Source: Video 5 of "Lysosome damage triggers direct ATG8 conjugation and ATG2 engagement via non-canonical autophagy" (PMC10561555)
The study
The authors damage lysosomes in cultured human cells with drugs or crystals and test how ATG8-family proteins, including LC3A, respond, and which autophagy-related pathway is involved.

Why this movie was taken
It is one of several close-up live recordings of GFP-LC3A after lysosome damage. MCF10A cells (human breast epithelial line) expressing GFP-LC3A were treated with LLOMe (250 µM), a lysosome-damaging agent. Single panel, single channel, cropped to a small region of a cell; the display appears inverted, so darker means more GFP-LC3A. No lysosome or other organelle marker is shown. Spinning-disc confocal image stacks were taken every 30 s; 28 frames, printed clock 00:00 to 13:30 (min:s), played at 2 frames/s. It is not stated whether 00:00 is the moment LLOMe was added. No scale bar is visible; the scale of this crop is not stated.

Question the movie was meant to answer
How do the amount, shape and position of GFP-LC3A-labelled structures change over time in LLOMe-treated cells, if at all?

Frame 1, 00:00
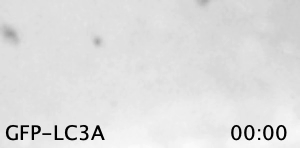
This epithelial cell keeps most of its GFP-LC3A as a soluble cytosolic pool, seen here as a faint, nearly even haze with only a few compact concentrations. LC3A belongs to the ATG8 family: in other work, the ATG16L1-containing conjugation machinery attaches it to lipid, which turns a diffusing protein into a membrane-bound one. A bright focus therefore usually reports a membrane where LC3A has been lipidated, though aggregates of the tagged protein can look similar.

Lysosomes normally hold acid and hydrolases behind an intact membrane. LLOMe enters them and is polymerised by cathepsin C into membrane-disrupting products, so protons and then contents leak out. Cells can answer by repairing the membrane, by building an autophagosome around the damaged lysosome, or by conjugating ATG8s directly onto its single membrane. The movie asks where and in what form LC3A gathers during this stress.

At 00:00 there is little recruitment: one small, discrete focus, a larger elongated one and another cut by the crop edge. These could be basal autophagosomes, or early responders if LLOMe was already present. With no lysosome marker, their identity stays open, and no LC3A-coated ring is resolved yet.

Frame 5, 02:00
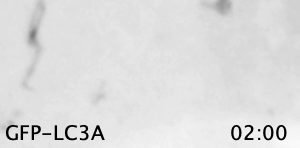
LC3A now marks a compartment drawn out into thin tubules, a form that compact autophagosomes alone would not explain. A short, faint strand already reaches in from the left edge at 00:30, near where the elongated focus had been. By 01:00 a swollen body on a curved stalk lies at the left of the region, and it enlarges by 01:30. By 02:00 it is denser and carries a second, kinked tubule from its opposite side, absent 30 s earlier. The body at the upper edge keeps a shorter side process from 01:00 onward.

Such rapid extension is probably membrane pulled by motors along microtubules, which would also account for the bends. In other work, damaged lysosomes form tubules that may help recover membrane; here LC3A is probably conjugated to, or flowing along, a similar membrane. A tubular endosome or a tubule entering the imaged volume remains possible.

The small initial focus is lost after 00:30, and its link to the faint branched structure at 02:00 cannot be traced. Labelled signal in the region has nearly tripled while the cytosolic haze has not visibly fallen, so recruitment or arrival looks local.

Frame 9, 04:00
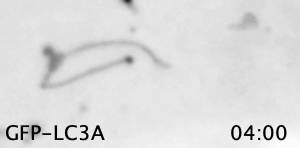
The LC3A-positive compartment is remodelling into a branched tubular network, with membrane apparently passing between body and tubules. By 02:30 a bent tubule with a long new arm replaces the swollen body, and a small LC3A bulb caps a side branch, so the body was either drawn out into tubule or shifted along that branch. The arm lengthens until 03:00, when a second arm grows from the three-way junction beneath the bulb and continues extending to 04:00. This progressive growth weakens the idea that tubules merely entered the imaged volume.

By 03:30 the first arm has shortened and carries a dense LC3A focus at its tip. Recoil could gather membrane there, though fission of the distal part or a docked vesicle would also fit. A short side branch present at 03:30 is gone by 04:00, while the junction swells and joins the bulb above it, by membrane flowing back, by the bulb merging in, or both.

The sharp corner stays nearly in place, suggesting an anchor or microtubule crossing. The arms also become denser in LC3A, consistent with continuing lipidation or redistribution along the membrane. By 04:00 a separate, much denser LC3A-positive body enters at the upper edge, above the arms.

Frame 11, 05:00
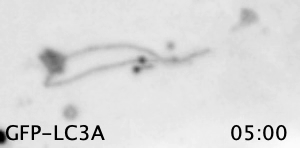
The tubules now share space with mobile LC3A-positive vesicles, and both arms converge on what is probably a common microtubule path. By 04:30 a thin extension runs beyond the focus on the lower arm, so that focus now sits along a tubule rather than at its end; a docked vesicle or local swelling fits better than simple recoil. In the same frame the upper arm turns sharply down and crosses this extension, and by 05:00 a tubule continues well beyond the crossing. Contact or fusion between the arms cannot be told from overlap.

A dense body with short processes appears near the arm ends at 04:30, just as the dense body that entered at the upper edge disappears, and by 05:00 a similar tailed focus lies beside the lower arm's focus. This could be one carrier moving quickly, but 30 s gaps leave that unproven.

The left body broadens while its tubules persist, so it is not simply being drained. Below it, a vesicle resolves into a faint ring by 05:00, suggesting LC3A on its limiting membrane. A swollen damaged lysosome or an autophagosome could look like this.

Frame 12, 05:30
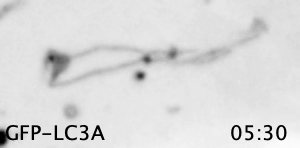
The tubules are still lengthening and are probably under tension. The left body has sharpened into a triangle with a tubule leaving each of two corners, as expected if motors pull its membrane from both points. Distally, LC3A-positive membrane now reaches the faint body at the upper right, well beyond the 05:00 tip. That body already had a process pointing this way, so growth from its side or simple overlap could also close the gap, and membrane continuity is unproven.

Beyond the crossing the strands separate again, which favours neighbouring tubules on a shared or bundled track over complete fusion of the arms.

A dense LC3A focus appears in the body's outer corner, either a local membrane domain or a vesicle docked on it. The weak vesicle above the tubules now lies on the upper one and is denser, while the tailed focus has lost its tail, rounded up and moved away, as a released carrier might. The LC3A ring persists, so it is a stable compartment over this interval.

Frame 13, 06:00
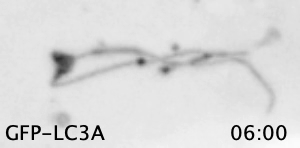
The tubules keep extending, and one has taken a new route. Beyond the crossing, a thin LC3A-positive strand now turns sharply and runs well past its former reach, while a neighbour ends short of the upper-right body. That body has moved away with a short tail, leaving a gap. The apparent bridge at 05:30 was therefore either overlap or a contact that has since broken. The bend probably reflects motors switching to another microtubule, though a freed tubule swinging across could look similar.

The left body becomes denser in LC3A at roughly the same size while its tubules persist, and the upper arm also thickens. This fits continued lipidation better than simple redistribution, although membrane folding or flow back could contribute. Its corner focus blends into the denser body, while the concave outer edge suggests pulling at the corners.

Vesicles remain near the arms, but their identities across 30 s are uncertain. The ring has shifted and its hollow centre is less clear, perhaps through defocus.

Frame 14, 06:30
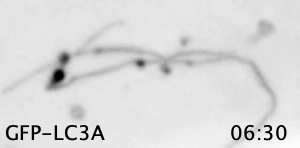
The left compartment is constricting into two lobes while LC3A-positive membrane keeps moving out into tubules. In 30 s the triangle has become a small rounded focus on the upper arm and a denser teardrop at the root of the lower arm. A faint neck still seems to link them, so this could be early fission, tubule pearling or two bodies pulled apart. The lower lobe's intensity may partly be LC3A packed into less area, so density alone does not show new lipidation.

Two thin tubules, absent at 06:00, point in opposite directions on nearly one line through the upper lobe. Motors of opposite polarity may be drawing membrane both ways along one microtubule, though a separate tubule crossing here would look alike.

The distal tubule keeps its bend and continues faintly to the crop edge, which favours growth along a stable track. The lower-left ring has shifted, and its paler centre is faintly visible again, supporting defocus at 06:00.

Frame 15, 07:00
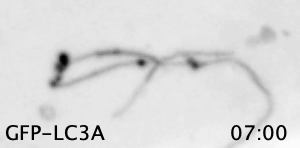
The left compartment has not divided. It is now drawn out into a chain of LC3A-positive beads joined by narrow necks, which favours pearling over completed fission at 06:30. The densest lobe now lies at the root of the upper arm, with smaller beads leading down to the lower arm's root. Membrane or a dense vesicle probably moved along the chain, since both arms stay anchored at its ends, although the lobes could have exchanged LC3A instead.

Both thin tubules through the upper lobe vanish together. That favours one separate, mobile tubule crossing there over motors drawing membrane both ways. A new tubule now slants back from the arm crossing; whether it grew there or is the same tubule relocated cannot be told at 30 s intervals.

Just beyond the crossing, an LC3A focus becomes larger and elongated as two nearby vesicles disappear, possibly by docking or fusion. The distal strands now part where they had met, while the bent tubule persists, supporting separate tubules. The ring's pale centre is clear again, so its limiting membrane keeps LC3A as it moves.

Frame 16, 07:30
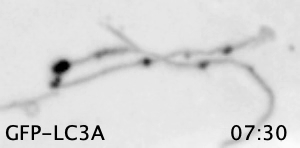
The beaded compartment is collapsing toward its upper end. The upper LC3A beads are now one larger, dense ovoid, while two small beads still link it to the lower arm's root. This supports pearling with membrane draining into one lobe. The ovoid seems larger than the lobe and beads it replaced, so continued lipidation or arrival of another vesicle may contribute, but its signal is too dense on this display to judge.

A long, faint LC3A-positive tubule now leads from near the lower root to the crop edge, along the ring. It may have grown from the root, or a separate tubule may have moved in; the ring's contact could be docking or overlap.

At the crossing, the backward-slanting tubule is replaced by one slanting the opposite way, as if a free end swung about a fixed point. The upper distal strand reaches the upper-right body again, repeating the 05:30 apparent contact. The elongated focus is replaced by separate foci on both strands, possibly by splitting, whereas the bent tubule holds its path.

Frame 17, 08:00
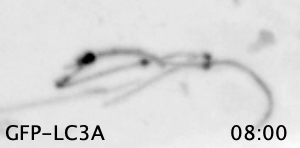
The dense lobe is now being hauled along the upper arm toward the crossing, and its link to the lower root stretches instead of breaking. The LC3A-positive beads between them become a thin neck, while the root keeps its place and its lower arm. This fits motor pulling or shortening of the upper arm against an anchored root, and it supports continuous membrane over completed fission. The root has paled, but the lobe has not grown, so continued drainage into it is not evident; its dense signal could hide a gain.

The faint lower tubule now passes below the root and on toward the crossing, so it is more likely a separate tubule than the outgrowth suggested at 07:30. The ring beside it is no longer visible.

The upper distal strand now ends at a focus nearer the crossing, reopening the gap to the upper-right body, so that contact was again transient or only overlap. The free tubule above the crossing is gone and another slants below, by swinging or new growth. The bent tubule persists.

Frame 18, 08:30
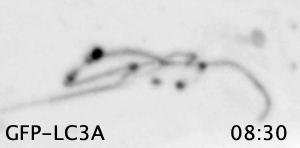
The whole left compartment is now moving toward the crossing, so its root is no longer a fixed anchor. The dense lobe and the root shift together by a similar distance, and their separation barely changes. The neck between them thins almost to invisibility, while LC3A gathers into a focus within the root. Membrane draining from the neck into both ends would explain this. The coordinated movement suggests a persisting tether, but lobe and root could also be pulled separately by their own arms, so fission is not excluded.

The focus on the lower arm travels the opposite way, toward the root, as expected of a motor-driven vesicle or a sliding swelling. The long lower tubule now bends up to meet it, by contact or overlap.

The slanting tubule is gone and two LC3A-positive foci lie below the crossing. One sits near its former path, so fragmentation is possible, but arriving vesicles would look alike. Distally, the upper strand hooks back, probably recoiling, while the bent tubule persists.

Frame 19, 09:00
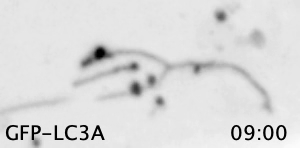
The LC3A-positive network is now breaking into separate pieces, and fission at the left is the best reading. The thinned neck between the dense lobe and the root is gone. The lobe keeps a denser, blunt stub pointing toward the former root, while the lower arm begins at a pale free end near where the root sat. The root's own focus has vanished, so its membrane probably passed into the stub or lower arm. The lobe advances only slightly, so fast hauling did not accompany the break.

The lower arm now ends at its focus, having lost its strand to the crossing, and the long lower tubule shows a gap, with its inner fragment leading to a larger LC3A focus. Scission enzymes acting on stretched tubules could explain these breaks; local defocus or pale, LC3A-poor stretches could mimic them.

The upper arm, crossing and bent tubule still form one line, but the hooked distal strand is gone, by retraction or merging into that line. Three foci now lie below the crossing, one tailed, as expected of mobile carriers or released fragments. A separate dense focus also appears beside the pale upper-right body, well away from any tubule, so some LC3A is arriving on independent carriers.

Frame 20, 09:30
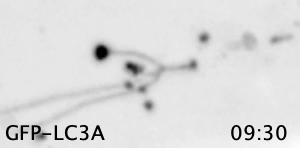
The detached LC3A-positive pieces are rounding up and gathering their membrane, as stretched tubules do once released. The dense lobe stays in place but becomes larger and round as its stub disappears, so retraction of the stub supports fission from the former root. The lower arm is also gone. An elongated, lumpy and denser body lies where its end focus was, probably the recoiled arm, perhaps fused or clustered with the large focus nearby. That focus is now paler or has moved.

Tubulation continues alongside this collapse. Two long, faint tubules now approach the foci below the crossing, one aligned with each piece of the supposedly broken lower tubule. The 09:00 gap was therefore more likely between two separate tubules than a scission, and both have probably grown or come into focus. The lower one appears to reach the crossing by a curved link.

The bent distal tubule has vanished, leaving a short strand ending in a focus near where one sat on it. Severing or rapid retraction would fit; the new rod at the upper right could be a fragment or an unrelated carrier. The independent dense focus near the pale body has probably moved toward the network without joining the strand.

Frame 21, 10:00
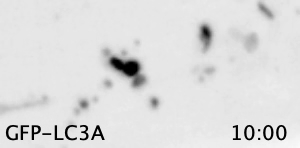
The tubular network has collapsed within 30 s into compact LC3A-positive bodies and scattered small vesicles. The upper arm, the crossing and its distal strand are all gone, while the pale upper-right body stays visible, so whole-field defocus is unlikely. The dense lobe has probably travelled along its shortening arm to meet the lumpy body, since a round and an elongated body now touch where the arms used to converge. Which is which is uncertain, and contact does not prove fusion. The pair covers nearly twice the dense area that lobe and lumpy body had separately, and labelled signal in the region has not fallen overall since 09:00, so much of the tubules' membrane was probably reeled into these bodies.

The two long tubules probably broke up as well as retracting. Small LC3A foci lie along or near their former paths, and the upper one survives as a stub ending in a focus at its inner end. In another close-up of the same treatment, a tubule is replaced within 30 s by a row of foci along its course, which favours vesiculation here too, though arriving vesicles could look similar.

Two foci below the crossing are replaced by one larger, paler body against the dense pair, possibly by merging. Distally, the strand's end focus has gone and only faint specks lie near its place. The denser, tailed focus farther up is more likely the independent carrier already there at 09:30, now larger, than a product of the lost strand.

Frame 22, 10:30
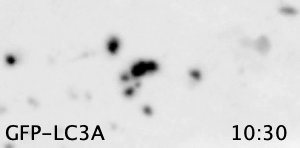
The remaining LC3A-positive membrane keeps condensing into compact bodies, and no long tubule re-forms. The touching dense bodies now meet across a wider waist with only a shallow notch, so fusion is more plausible, though tight docking or signal too dense to resolve could look the same. The larger lobe now lies on the opposite side, so the pair rotated or exchanged membrane. It shifts in the same direction as the pale distal body, so some of that movement may be drift of the whole region.

The pale body against the pair is replaced by three smaller foci, perhaps by splitting or through new arrivals. The last stub disappears, leaving faint specks.

A dense ovoid above the pair and a dense focus near the crop edge appear within 30 s, probably carried in by motors or from another depth. Distally, the tailed focus is gone. The ovoid matches its overall size, so it may be that carrier after fast transport, whereas the smaller, rounder distal focus lies close to the specks left near the lost strand and could have condensed from them. A tailed carrier that shrank and moved would also fit the round focus, and 30 s gaps leave this open.

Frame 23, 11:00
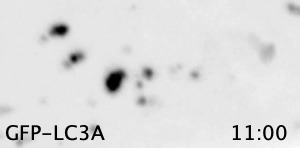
The dense LC3A-positive pair is now one compact body travelling as a unit. Its waist is gone and it forms a smooth teardrop with one small shoulder, occupying roughly the area the pair had, so fusion is now the better reading. Very tight docking could still hide in the saturated signal. It has moved well toward the former left compartment, while the distal focus hardly moves and the pale distal body shifts only slightly another way. This is therefore probably motor transport and not drift.

The small foci now lie on its trailing side, so the body has moved past at least some of them and they are not firmly tethered to it. One sits near the pair's former smaller lobe and could be membrane left behind.

The ovoid and the crop-edge focus have left their places, and two elongated carriers appear to the left, each with paler LC3A beside it. Size suggests the upper one is the ovoid, but 30 s gaps leave their identities open. No long tubule re-forms.

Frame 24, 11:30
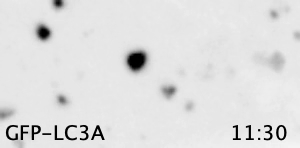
The fused LC3A-positive body is relaxing to a near sphere while it reverses course. Its shoulder is gone and it covers roughly the same area, so the two partners have probably become one membrane compartment and the rounding needs no added membrane. Saturated signal could still hide two tightly docked bodies or a change in LC3A. It has moved back away from the former left compartment, whereas the pale distal body shifts less and in another direction. That fits opposing microtubule motors trading control of one cargo better than drift.

The small foci remain separate carriers: a paler, lobed cluster and a single focus now lie farther from the body's new path, and the cluster may be two or three earlier foci docked or merging.

At the left, the elongated carriers are replaced by two dense, compact foci, one cut by the crop edge, and a weaker one lower down. The round focus is probably the upper carrier, but the other matches are uncertain. No tubule re-forms, so LC3A remains in compact bodies.

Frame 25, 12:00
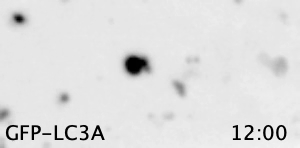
The fused body has stopped travelling and is no longer a simple sphere: its LC3A-positive membrane now carries a dense side lobe with a short, paler hook, on the side facing the small carriers. Its labelled area rises by about a fifth, which favours a small vesicle docking or merging there over membrane merely rearranged within the body. A motor could still be starting to pull out a new tubule, or a partner that never fully merged may have rotated into view, so the case for complete fusion at 11:30 is weaker.

The lobed cluster is replaced by a single elongated carrier. Fusion of its parts or stretching during transport would fit, and its nearby single focus has gone or moved. Faint new LC3A specks lie around it, of unknown origin.

At the left, one of the two dense foci has left and the other is probably moving outward, smaller and less dense; which one remains is uncertain. The weaker focus below barely moves, so transport differs between carriers. No long tubule re-forms.

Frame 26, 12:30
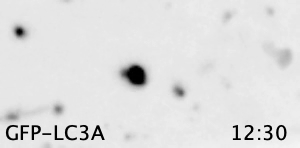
A thin LC3A-positive tubule is visible again, so collapse into compact bodies has not ended tubulation. At the lower left, a faint straight strand now runs between the weak focus and the focus at the crop edge. One may have drawn membrane from the other, or a tubule may have moved into place beneath both, so continuity is unproven.

The fused body has lost its side lobe and hook, and its dense core looks slightly fuller, as if the lobe was absorbed. A short, paler projection now stands on the opposite side. Rotation carrying the lobe around is possible, as is a new pull or a docked vesicle; its short life argues against steady tubule growth from the 12:00 site.

The elongated carrier becomes shorter and denser, as a relaxing membrane would, although reorientation could look similar. The upper-left focus reverses its outward course. It, the fused body and the weak focus shift the same way, so local cytoplasmic movement may contribute, while the pale distal body goes the other way.

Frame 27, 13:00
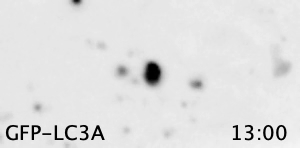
The fused body has parted from what sat on its side, and the membrane left behind looks like a separate vesicle. The body moves away from the former left compartment, losing its pale projection, while a discrete, weaker LC3A focus now lies almost exactly where that projection stood. Release of a docked vesicle or scission of a short bud would fit; a newly arrived carrier is possible. The body becomes a smooth oval with a paler lower cap, and its labelled area falls by about 15%, as expected if a small part separated while most of the membrane stayed.

The small elongated carrier travels a similar distance the same way, nearly keeping its spacing. A shared track, tether or local cytoplasmic flow could explain this; whole-field drift does not, because the pale distal body moves mainly downward.

At the lower left, the faint tubule and crop-edge focus are gone, leaving one small focus, so that link was short-lived. The dense upper-left focus has also left its place; another at the top edge may be it after fast transport, but the match is uncertain.

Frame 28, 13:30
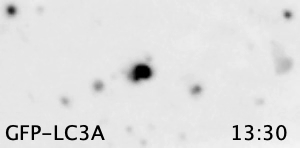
The fused body reverses again and moves back toward the former left compartment, still one dense compartment but not smoothly rounded. Its LC3A-positive membrane now bulges on the leading side, where a dense corner grades into a paler shoulder. This could be membrane drawn forward by a motor, a docking vesicle, or the 13:00 lower cap rotated around, so full fusion remains unproven.

A weaker focus of similar size and density lies farther ahead. It is probably the vesicle left behind at 13:00, now moving independently, which would support release; alternatively, that vesicle rejoined the body as the shoulder and another arrived. The small elongated carrier does not follow the body, shifting only slightly downward, which weakens the shared tether or flow suggested at 13:00.

Dense foci near both upper corners are probably fast carriers, but their origins are untraceable. The recording ends with LC3A in compact, mobile bodies and no long tubules. Without a lysosome marker, it cannot show whether these are recovered lysosomes, autophagosomes or other compartments.

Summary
LC3A is normally largely soluble; lipidation anchors it to membranes, so local accumulation probably reports conjugation, here during LLOMe-induced lysosomal stress. At 00:00 the cell shows mostly cytosolic haze and a few foci. A faint strand is present at 00:30, and from 01:00 to 02:00 a swollen LC3A-positive body appears with thin tubules. By 06:00 it is a dense triangle with two long arms that meet along what is probably a shared microtubule path, with a bent tubule extending beyond. Motors probably supply the pull. From 06:30 to 08:30 the body constricts, beads and is stretched between a dense lobe and its root, then the neck disappears at 09:00, most likely by fission. The detached pieces round up by 09:30, and by 10:00 the network has collapsed into compact bodies and scattered vesicles. Two dense bodies probably fuse by 11:00, although tight docking is not excluded. The resulting body then moves back and forth until 13:30, probably gaining and releasing a small vesicle on the way. Only one short, faint strand reappears, at 12:30.

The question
The movie answers this clearly for shape and position, and in relative terms for amount. GFP-LC3A goes from sparse foci (00:00) to a body with a tubular network (06:00, 08:30), then to compact, mobile bodies (11:00, 13:30). Labelled signal in the region rises about sevenfold by 04:00 and at least fifteenfold by 07:30, stays near that level through the collapse, then falls by about 40% between 10:00 and 13:30. These are minimum values from 06:30, when the densest bodies saturate. The haze pales slightly throughout, as expected if soluble LC3A is being used up, though bleaching could contribute. The late fall probably reflects carriers leaving this small crop or its imaged depth: in a wider recording of the same treatment, on its own clock, labelled signal keeps rising to its end at 23 min. Without an organelle marker, untreated control or confirmed LLOMe addition time, the movie cannot show that these are damaged lysosomes, that LLOMe caused the changes, or which conjugation pathway acted.

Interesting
1. The tubules are lost almost together between 09:00 and 10:00, after the neck thins, yet labelled signal does not fall overall. Membrane was probably reeled into the dense bodies and partly cut into vesicles; another close-up of this treatment shows a tubule replaced by a row of foci within 30 s. I am confident of the collapse but not of its cause. In LLOMe-treated cells expressing LRRK2, losing RILPL1, a dynactin-binding adaptor, reduced tubule retraction and fission, whereas knocking down the kinesin-1 KIF5B left tubulation unchanged [PMC12459091]. Image microtubules at one-second intervals, with RILPL1 depletion or nocodazole.

2. The main body stays dense in LC3A for minutes after the tubules vanish, so tubulation did not strip LC3A from it. Membrane may be recovered into the body, or LC3A may still be added. I am moderately sure of retention and unsure of its source. Photobleach one body and compare recovery in cells with ATG16L1 K490A, which blocks the V-ATPase-ATG16L1 route, with and without TECPR1, because some LC3 lipidation persists after LLOMe without ATG16L1 [PMC10481663].

3. The pale distal body stays weakly labelled beside much denser ones. Neighbouring compartments may differ in damage or identity, or it may lie partly out of focus. This is tentative. Image LAMP1, galectin-3 and a pH sensor alongside LC3A, using full image stacks.

